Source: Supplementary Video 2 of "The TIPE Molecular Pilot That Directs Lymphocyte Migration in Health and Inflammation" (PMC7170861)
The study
The authors ask whether two lipid-binding proteins of the TIPE family, TNFAIP8 and TIPE2, have a role in the migration of mouse leukocytes, comparing wild-type, single-knockout and double-knockout cells.

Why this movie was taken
It is part of the chemotaxis assay. CD4+ T cells from the spleens of mice lacking both Tnfaip8 and Tipe2 were loaded into a collagen IV-coated Ibidi µ-slide, and the chemokine CCL21 was applied to the left side of the chamber. Single panel, greyscale, cells bright on a dark background; the text does not say what label, if any, makes them bright. Spinning-disk confocal microscope, 10× magnification, one frame about every 45 s, 76 frames; printed clock 00:00:00 to 00:56:22 (h:min:s). Scale bar 50 µm. A companion movie shows wild-type T cells under the same conditions.

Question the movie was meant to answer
How do T cells lacking both proteins move when CCL21 is supplied from the left, in terms of direction and speed?

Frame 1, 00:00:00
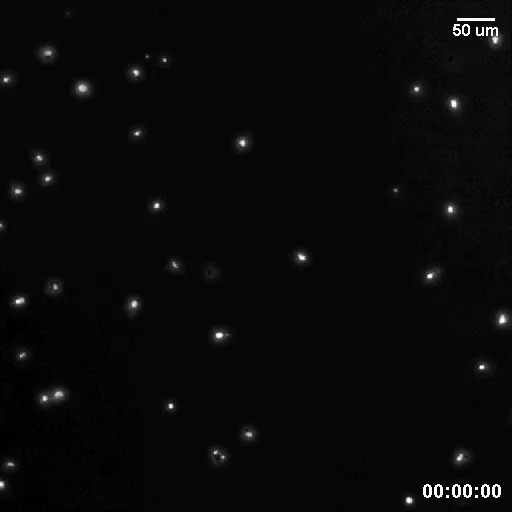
These CD4+ T cells, taken from the spleens of mice lacking both TNFAIP8 and TIPE2, sit scattered and mostly separate on collagen IV, with CCL21 supplied from the left. In normal T cells, CCL21 binds CCR7, a Gαi-coupled receptor. A difference in receptor occupancy across the cell is turned into polarity: phosphoinositide and Rac signalling drive actin growth at the front, while Rho and myosin II contract the rear. TNFAIP8 and TIPE2 bind phosphoinositides, so they could plausibly help link receptor to cytoskeleton. The experiment asks whether cells without either protein can still move, and whether they can still choose a direction.

At time zero most cells are compact and roughly round, with a bright centre and a dimmer surround, as expected of lymphocytes not yet clearly polarized. A few look drawn out or have a small trailing spot, and one pair touches toward the lower left; these may be early polarity or chance contact. Because the label is unspecified, the uneven brightness inside cells cannot be assigned to a structure. Roughly three dozen cells are present, more on the CCL21 side, but this probably reflects loading, since one frame cannot show migration. The gradient itself is invisible, so only later tracks can reveal a response.

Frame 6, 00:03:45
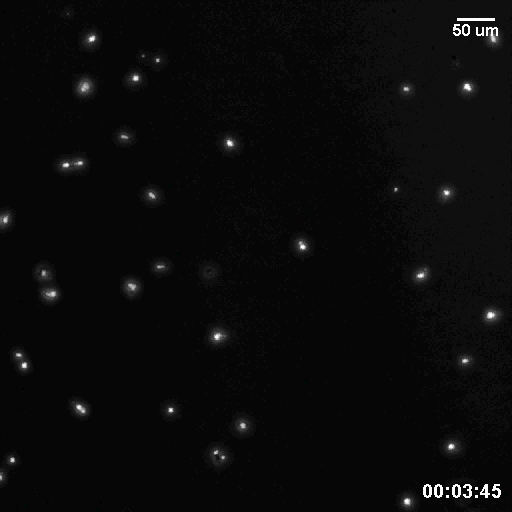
Many of these double-knockout T cells are already crawling, so actin-driven motility does not require TNFAIP8 or TIPE2. One cell near the upper left covers about 60 µm, or 16 µm/min, within the range known for fast T cells. Others barely move, including a dim, ring-like cell left of centre, which argues against flow or stage drift as the cause.

Direction is mixed. Several cells in the middle and far from the source shift some 15–25 µm toward CCL21, but some of the fastest cells near the source travel away from it. Bright cell interiors stretch and round up between frames, consistent with repeated reshaping. This probably reflects chemokinesis or spontaneous motility with only a partial directional bias; receptor saturation near the source or an immature gradient could also explain it.

The touching pair separates, its members heading opposite ways, so their contact was transient. Other cells meet and travel briefly side by side.

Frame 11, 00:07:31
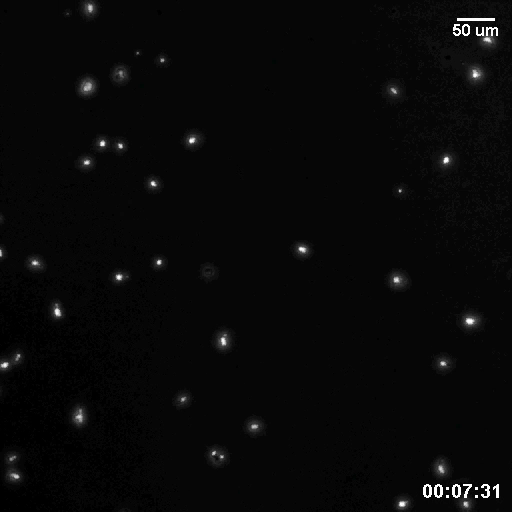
These double-knockout T cells still sustain directed runs as well as fast crawling, and the bias toward CCL21 is clearest far from the source. One central cell covers about 50 µm toward the chemokine (roughly 13 µm/min), and three cells on the far side each advance about 30 µm. Their neighbours move mostly sideways, however, so the bias is incomplete.

Nearer the source, headings stay mixed. The two touching cells at upper left separate and run 30–40 µm, both with a component away from CCL21, while the cell above them moves across the gradient. This fits the earlier idea of local receptor saturation or desensitization, but so would random persistent walking; the wild-type comparison is needed.

Some migrating cells show front–rear polarity. One turning toward the source keeps a small bright spot behind it, and another moving downward draws out a tail, probably a uropod. The ring-like, two-spot and several compact cells stay put, so motility varies between cells.

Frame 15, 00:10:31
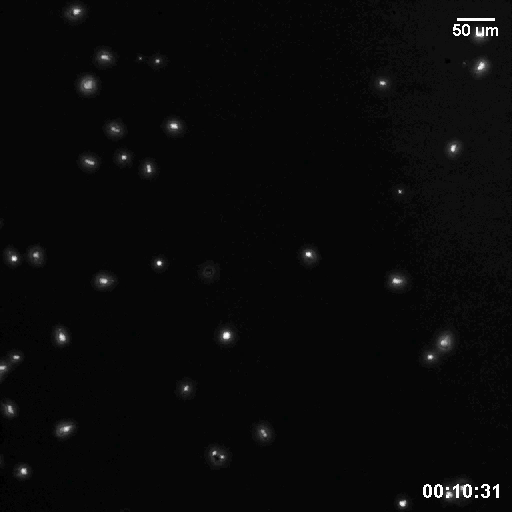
These double-knockout T cells keep crawling, and direction remains divided. On the far side, one cell covers about 44 µm diagonally (15 µm/min), 34 µm of it toward CCL21, and two others advance about 19 µm. Two neighbours move 13–18 µm mostly across the gradient, retreating only 8–9 µm, so the far-side bias continues with exceptions, averaging about 1 µm/min source-ward. Nearer the source, several cells now move 20–30 µm with a component toward it, while others cross the gradient, and two emerge from the source-side edge. This weakens saturation near the source as an explanation and fits persistent walking with, at most, a modest chemotactic bias.

Front–rear polarity can last for minutes: one cell advances about 20 µm toward CCL21 with a small spot still behind it, probably at its uropod. Another broadens, rounds and elongates as it turns, suggesting repeated cytoskeletal reorganization.

The fastest far-side cell turns dim and ring-like for one frame, then compact again, so this look does not by itself mark an inactive cell; changing shape or focal height could produce it. The stationary ring-like and two-spot cells still do not move.

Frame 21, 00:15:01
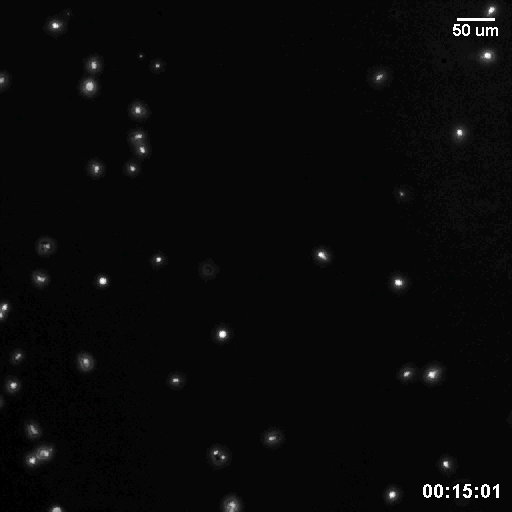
These double-knockout T cells continue crawling at roughly 7–12 µm/min without agreeing on a direction. Near the source, one cell makes a steady run of about 52 µm toward CCL21 and two others travel 30–45 µm with a source-ward component, but three cells at lower left each move 43–46 µm diagonally away. On the far side, the touching pair separates as both members drift source-ward, one mostly across the gradient, while a central cell backs off by about 18 µm.

I was too quick to discount receptor saturation or desensitization near the source: outward runs are again common there. However, cells heading inward soon leave view, which biases the visible sample, and random persistent walking still fits.

Motility also pauses in individual cells. One left of centre stays in place, then contracts within a frame from an elongated to a compact, bright form and remains so, probably rounding up or changing height. Elsewhere, crossing paths bring cells into contact, with no sign of stable clustering.

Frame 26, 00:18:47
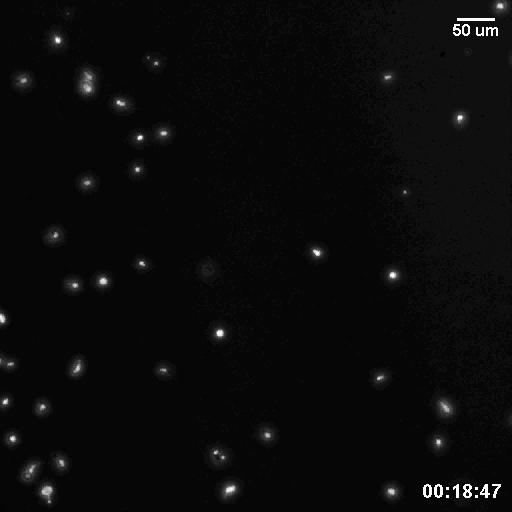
These double-knockout T cells keep crawling at up to about 15 µm/min and still share no heading, so motility persists while directional bias stays weak. One far-side cell from the recently separated pair runs about 35 µm toward CCL21, while its former partner travels about 47 µm, mostly across the gradient. Another leaves view on the side away from the source. Near the source, three cells advance about 45–56 µm with a strong component away from CCL21, yet several others move 20–25 µm with a component toward it. Opposite headings among close neighbours point to persistent walking set by each cell's own polarity, although receptor desensitization or a shallow gradient remains possible.

Contact does not generally stop migration: three cells at lower left crowd together for a minute or two, then disperse, and one of them is the fastest of the outward runners, crossing the group without slowing. The pair at upper left has instead closed up and remains touching.

Reshaping and travel can uncouple. One cell at lower left repeatedly elongates and compacts but shifts only about 14 µm, perhaps because its front is unstable or its grip poor.

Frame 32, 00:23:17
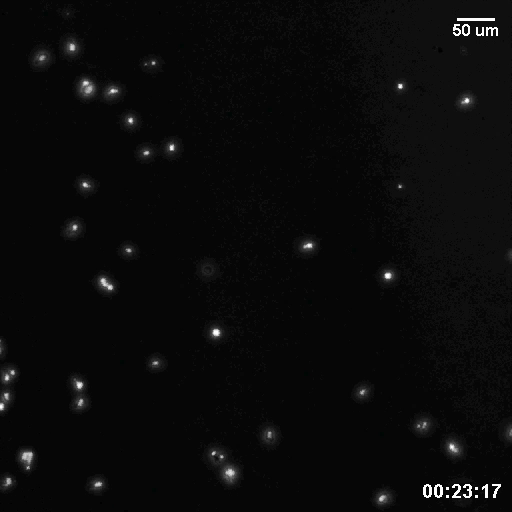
These double-knockout T cells keep crawling at up to about 13 µm/min, and each still seems to steer by its own polarity more than by a shared cue. At lower left, neighbours that should sense similar CCL21 disperse: one runs about 57 µm away from the source, another about 36 µm toward it, and a third about 53 µm mostly across the gradient. The third keeps a small bright spot at its rear, probably at the uropod, so front–rear organization can persist without either protein even when the heading is not source-ward. On the far side, one cell advances about 30 µm with a source-ward component while its neighbour travels some 55 µm across.

Contact does not reliably arrest migration. Left of centre, a cell travels outward to a compact, stationary one and appears to crawl around its edge, covering about 48 µm. Another outward runner meets a slower cell and is still touching it, while the upper-left pair remains together. The ring-like and two-spot cells stay put.

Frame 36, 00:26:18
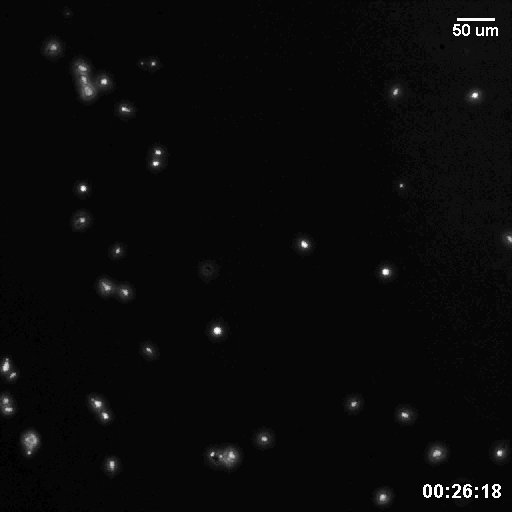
These double-knockout T cells are making and keeping more contacts while still crawling, so contact and motility coexist. At upper left, a cell moves about 30 µm to join the pair touching since about 00:18:47, weakening my earlier impression that nothing clusters stably. Two cells below meet, then pivot around each other. At lower left, neighbours travel in tandem about 35 µm (roughly 12 µm/min), mostly away from CCL21. One may be following the other, or they may simply adhere; the frames cannot tell. By contrast, the outward runner left of centre stretches, moves to the far side of its slower partner, then stalls beside it.

Direction differs by region. In the far lower group, four cells advance 12–23 µm toward CCL21, reviving the possibility of bias far from the source, although higher far-side cells barely advance or drift outward. Many near-source cells still head outward. One large cell moves about 23 µm across the gradient with a bright spot trailing, probably at its uropod.

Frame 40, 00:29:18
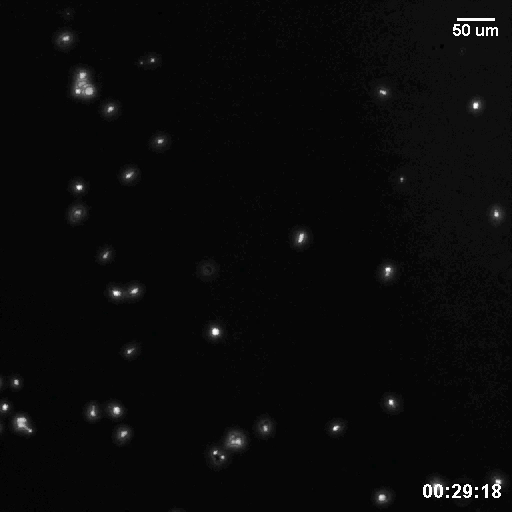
The heading of these double-knockout T cells now tilts toward CCL21, including well away from the source. Among far-side cells, two low ones travel about 24 and 38 µm and two higher ones about 17 and 36 µm, each gaining roughly 16–22 µm source-ward, while two near the lower corner run across the gradient. Nearer the source, one partner of the pivoting pair breaks away and covers about 37 µm, mostly source-ward (12 µm/min). Others still move outward, so this supports a modest bias but could be a temporary fluctuation.

The large tailed cell steers visibly: as it turns source-ward, its trailing spot swings to the new rear on a thin stalk, as expected if an intact uropod reorients with the polarity axis.

Contacts vary in fate. The upper-left group takes in a fourth cell and compacts, suggesting adhesion, whereas the lower-left tandem cells circle each other and part. Left of centre, the pair I called stalled shifts 12–15 µm outward together.

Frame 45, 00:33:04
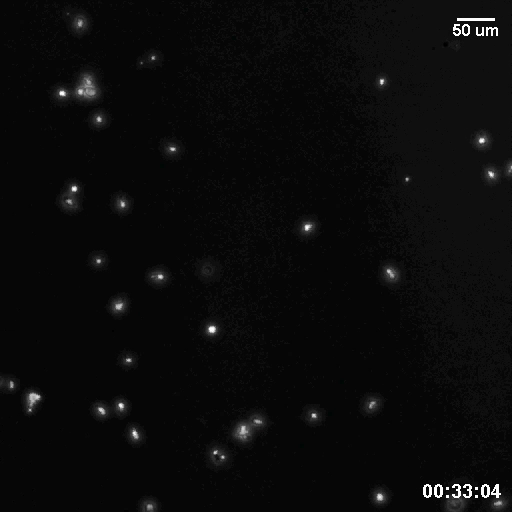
These double-knockout T cells lose the broad tilt toward CCL21 seen last time, so it looks more like a fluctuation than a field-wide bias. Only the lower far-side group keeps it: two cells advance about 24 and 34 µm, mostly source-ward. Higher up, two far-side cells run about 46 and 53 µm (up to 14 µm/min) across the gradient in opposite directions, so fast motility is intact while each cell's own polarity seems to set its heading.

Adhesions prove reversible. One upper-left cell leaves the four-cell group source-ward, then stops nearby, so I overstated that cluster's stability. Left of centre, the pair splits; one partner runs about 37 µm outward and draws out a thin tail behind it, probably a uropod. At lower left two cells overlap briefly and part; whether they passed or rebounded is unclear.

The large tailed cell turns again and travels about 35 µm, mostly across the gradient, with its spot still trailing, so its rear stays organized through repeated turns.

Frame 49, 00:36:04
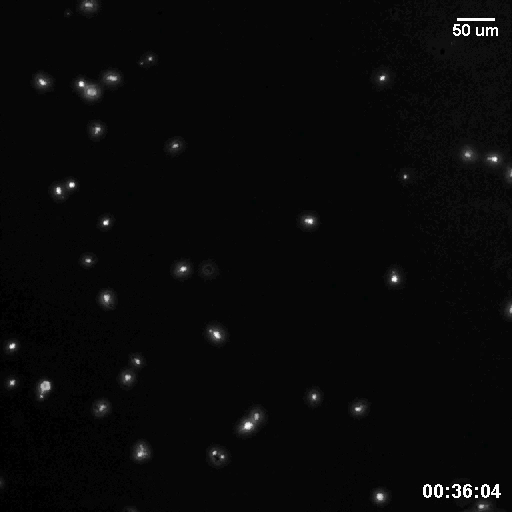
These double-knockout T cells switch between pausing and crawling, so stationary cells are not necessarily permanently inactive. A bright cell nearer the centre elongates, shows a small spot on its source-facing side and shifts about 8 µm outward, which fits early repolarization. This is not the crawler that rounded up earlier further left: it is the cell that carried a spot in the first minutes, lost it, and then sat round and almost still from about 00:10:30 until about 00:34. Its pause of over 20 minutes therefore looks like a reversible loss of polarity.

The upper-left group loosens further. The cell that had left and stopped resumes, advancing about 29 µm source-ward, while another departs about 32 µm the opposite way; two still touch. Opposite exits from one place suggest that individual polarity still outweighs any shared response to CCL21.

Elsewhere the bias remains incomplete: several left-side cells gain 14–22 µm source-ward, but others run outward or across. Two far-side cells meet and separate without stopping, one continuing about 41 µm with a source-ward component (roughly 14 µm/min), so contact need not arrest migration. The large tailed cell now heads outward, its spot still trailing, so rear polarity persists whatever the heading.

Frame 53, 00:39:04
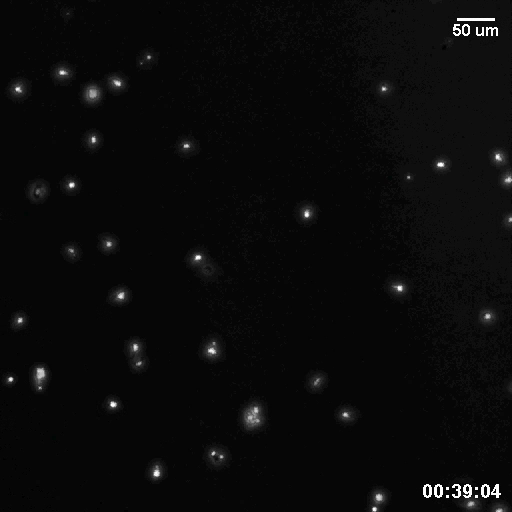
These double-knockout T cells still crawl quickly, but they respond unevenly to CCL21. Two far-side cells run 31–38 µm toward the source (up to about 13 µm/min), while the nearest neighbour of the faster one barely shifts. Upper-left cells also gain about 30 µm source-ward, yet several lower-left ones travel 16–32 µm outward. Source-ward steps now look more common, though this could again be a fluctuation.

The large tailed cell appears to extend competing lobes and then settle on one. Its rear spot stays put for over two minutes while the body becomes lobed, then advances about 11 µm across the gradient as the cell elongates. This suggests an anchored rear that releases late, probably by myosin contraction.

The cell waking left of centre travels 19 µm across the gradient with its spot behind, supporting repolarization. The upper-left group has fully separated. At lower left, one cell moves around a nearly stationary partner, covering about 42 µm, whereas the lower central pair compacts into an overlapping mass; fusion cannot be inferred.

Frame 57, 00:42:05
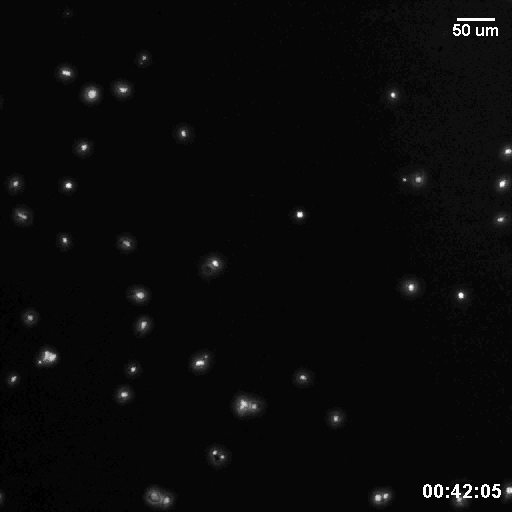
These double-knockout T cells again split by region: far-side cells favour CCL21, while a near-source group heads outward. Two far-side runners cover about 35 and 45 µm with mostly source-ward steps (up to 15 µm/min), though two neighbours drift about 15 µm away. Several lower-left cells move 13–24 µm outward, whereas an upper-left cell leaves source-ward. Local desensitization still fits, as does chance persistence.

Rear organization holds. The large tailed cell travels about 26 µm, mostly across the gradient, and its spot now follows closely instead of lagging, as if rear adhesion has eased. The reawakened cell turns partly source-ward for 23 µm, spot behind.

Contacts still mostly release. The lower central mass resolves into two touching cells, so it was overlap, not fusion. A dim, ring-like cell near the source edge brightens within 45 s, runs source-ward, meets an incoming cell, then turns across the gradient, possibly deflected. Left of centre, one crawler slides around the stationary ring-like cell.

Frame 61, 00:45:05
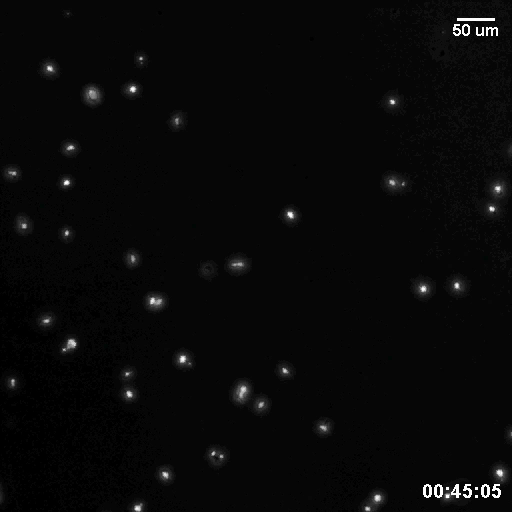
These double-knockout T cells keep crawling at up to about 12 µm/min, and the split by region persists: the far half drifts source-ward at about 2.8 µm/min on average, while near-source cells have almost no net direction. Far-side and central cells gain roughly 12–35 µm toward CCL21, with one far-side exception drifting 16 µm outward. Near the source, two upper-left cells run 18–22 µm source-ward while others head away. Local desensitization would weaken steering near the source, but opposite headings there also fit individual polarity.

The large tailed cell turns outward and across the gradient, covering about 34 µm with its spot behind. The reawakened cell travels 23 µm source-ward as its spot swings around the rear, consistent with a mobile uropod. Not every spot is one: the fastest far-side cell crawls over and past a small, nearly stationary spot that has been there alone since recording began, so it is a separate particle or tiny cell, not part of the runner.

Contacts remain labile. The crawler leaves the ring-like cell after about 32 µm of outward travel, and both lower pairs separate, while two cells left of centre meet, overlap and appear to rotate together.

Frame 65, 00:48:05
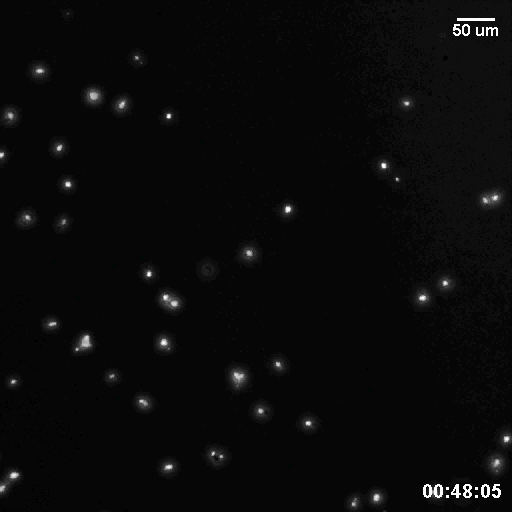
These double-knockout T cells keep crawling, but each holds its own heading. The reawakened cell runs about 34 µm (11 µm/min), diagonally, with about 25 µm gained toward CCL21 and its spot behind, extending its earlier source-ward travel. The large tailed cell advances about 17 µm outward. Its broad front narrows to a stalk and rear spot before the body turns across the gradient, consistent with myosin pulling in an adhering uropod. At lower left, two close neighbours each move about 20 µm in nearly opposite directions, again pointing to individual polarity.

On the far side, the longest runs are shorter than before, but average speed is unchanged at about 6 µm/min. Several cells gain about 15–20 µm source-ward, while the uppermost drifts 18 µm outward. Near the source, cells entering from that edge show that source-ward and outward traffic coexist.

The overlapping pair left of centre swings and partly reverses while moving outward together, so sustained rotation was an overreading. The far-side runner moves about 25 µm beyond the small particle it crawled over, which stays behind, so the encounter neither stopped nor captured it.

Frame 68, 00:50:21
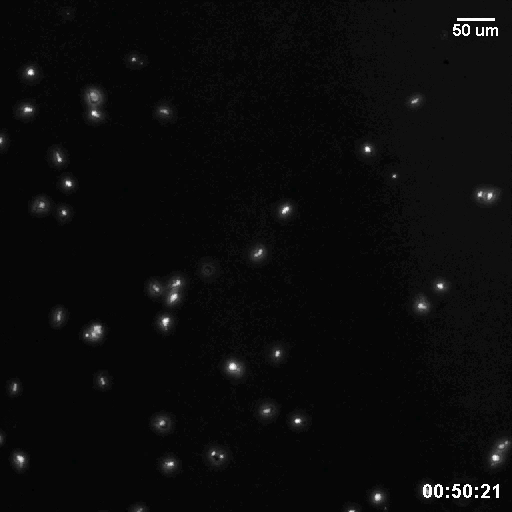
These double-knockout T cells keep crawling at up to about 17 µm/min while still heading in different directions, so speed persists without shared steering. One upper-left cell runs steadily about 37 µm toward CCL21, and a far-side cell covers 30 µm diagonally source-ward. Yet another near-source cell travels 36 µm outward and across the gradient, and two closer to the source move about 24 µm outward. Most other far-side cells shift 12 µm or less, and the far half slows slightly, to about 5 µm/min.

The reawakened cell swaps its source-ward run for about 28 µm across the gradient as its spot swings behind, so its rear follows the new heading. The large tailed cell advances about 23 µm outward and across, broad and lobed, its spot trailing.

Contacts again form with mixed effects. The upper-left runner ends touching a stationary cell, which then dims and looks ring-like, perhaps by reshaping or changing height. The central pair swings into line across the gradient, still attached, as a third cell comes alongside. The far-side runner is now about 50 µm from the small particle it crawled over.

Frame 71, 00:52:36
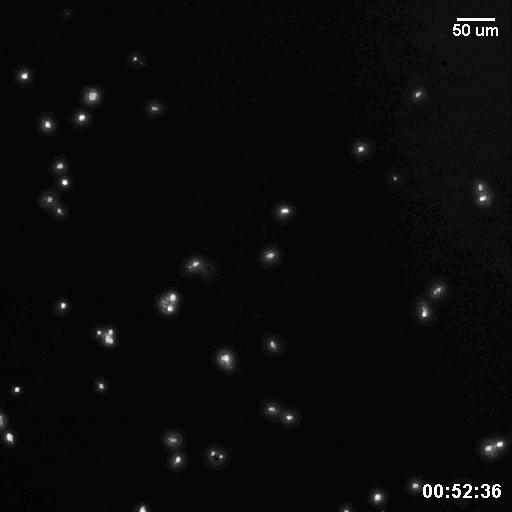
These double-knockout T cells still crawl at up to about 15 µm/min, but contacts are regrouping them faster than any shared heading emerges. Left of centre, the attached pair breaks. One partner runs about 34 µm, half of it outward and half across the gradient, to touch the ring-like cell. Two neighbours close on the other partner, one of them the reawakened cell with its small spot behind. The three end compacted, which fits reversible adhesion; chance convergence is also possible.

Headings stay individual. An upper-left cell covers about 33 µm outward and across the gradient, whereas a lower-left one travels about 32 µm across and partly source-ward. Far-side cells slow further, most shifting 10 µm or less. The large tailed cell advances some 20 µm, rear spot still trailing.

The upper-left runner leaves its stationary partner, which becomes compact and bright again. A central cell turns ring-like for one frame while advancing outward, so this look is clearly reversible and compatible with motility.

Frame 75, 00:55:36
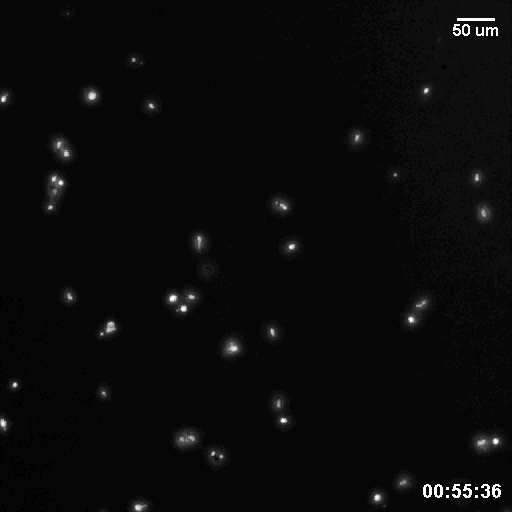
Near the end of the recording, these double-knockout T cells still crawl at roughly 10–17 µm/min without a shared heading, so neither the motor nor the weak steering has visibly run down. The far-side slowing partly eases: four lower cells gain about 11–22 µm toward CCL21. Higher up, a touching pair parts in opposite directions across the gradient, and a central cell runs about 30 µm outward. A slower neighbour of that cell draws out a small spot on its source-facing side, perhaps a forming uropod.

Near the source, one cell travels about 41 µm across and source-ward to the edge. Two others converge from opposite sides and touch, the faster covering about 51 µm, and the four cells below draw into a contacting chain. Yet the three-cell clump left of centre loosens, and the runner leaves the ring-like cell, elongating over 33 µm across the gradient. Adhesion therefore remains reversible.

The large tailed cell pivots about its nearly stationary rear spot, consistent with an anchored uropod. Motility and polarity clearly survive loss of both proteins; whether steering is impaired requires the wild-type tracks.

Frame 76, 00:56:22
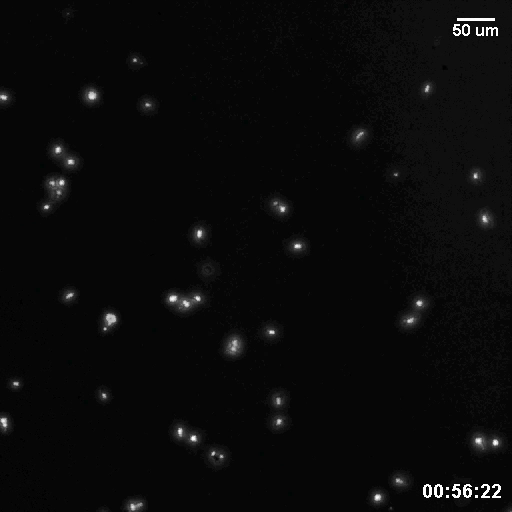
In this last 46 s, these double-knockout T cells mostly reshape and take short steps, still without a common heading. The runner that left the ring-like cell continues about 10 µm across the gradient (roughly 13 µm/min), shortening from elongated to compact, which fits rear contraction catching up with the front. The large tailed cell's rear spot, nearly stationary before, now advances about 7 µm behind the body, suggesting that an anchored uropod has released.

Contacts loosen in places: an overlapping pair at lower left resolves into two cells, and the two that had just converged at upper left draw apart. The three-cell clump opens into a row as one member shifts about 8 µm outward, while the four-cell chain stays together.

Over 56 minutes, fast crawling, rear organization and reversible adhesion persist without TNFAIP8 or TIPE2. Steering is what looks poor: averaged over all tracked cells, net drift toward CCL21 is only about 0.25 µm/min at a crawling speed of 6–6.5 µm/min, not distinguishable from zero. The companion cells, taken as wild type, drift source-ward at about 1.6 µm/min while crawling no faster, which suggests, from one film each, that losing both proteins costs direction rather than speed.

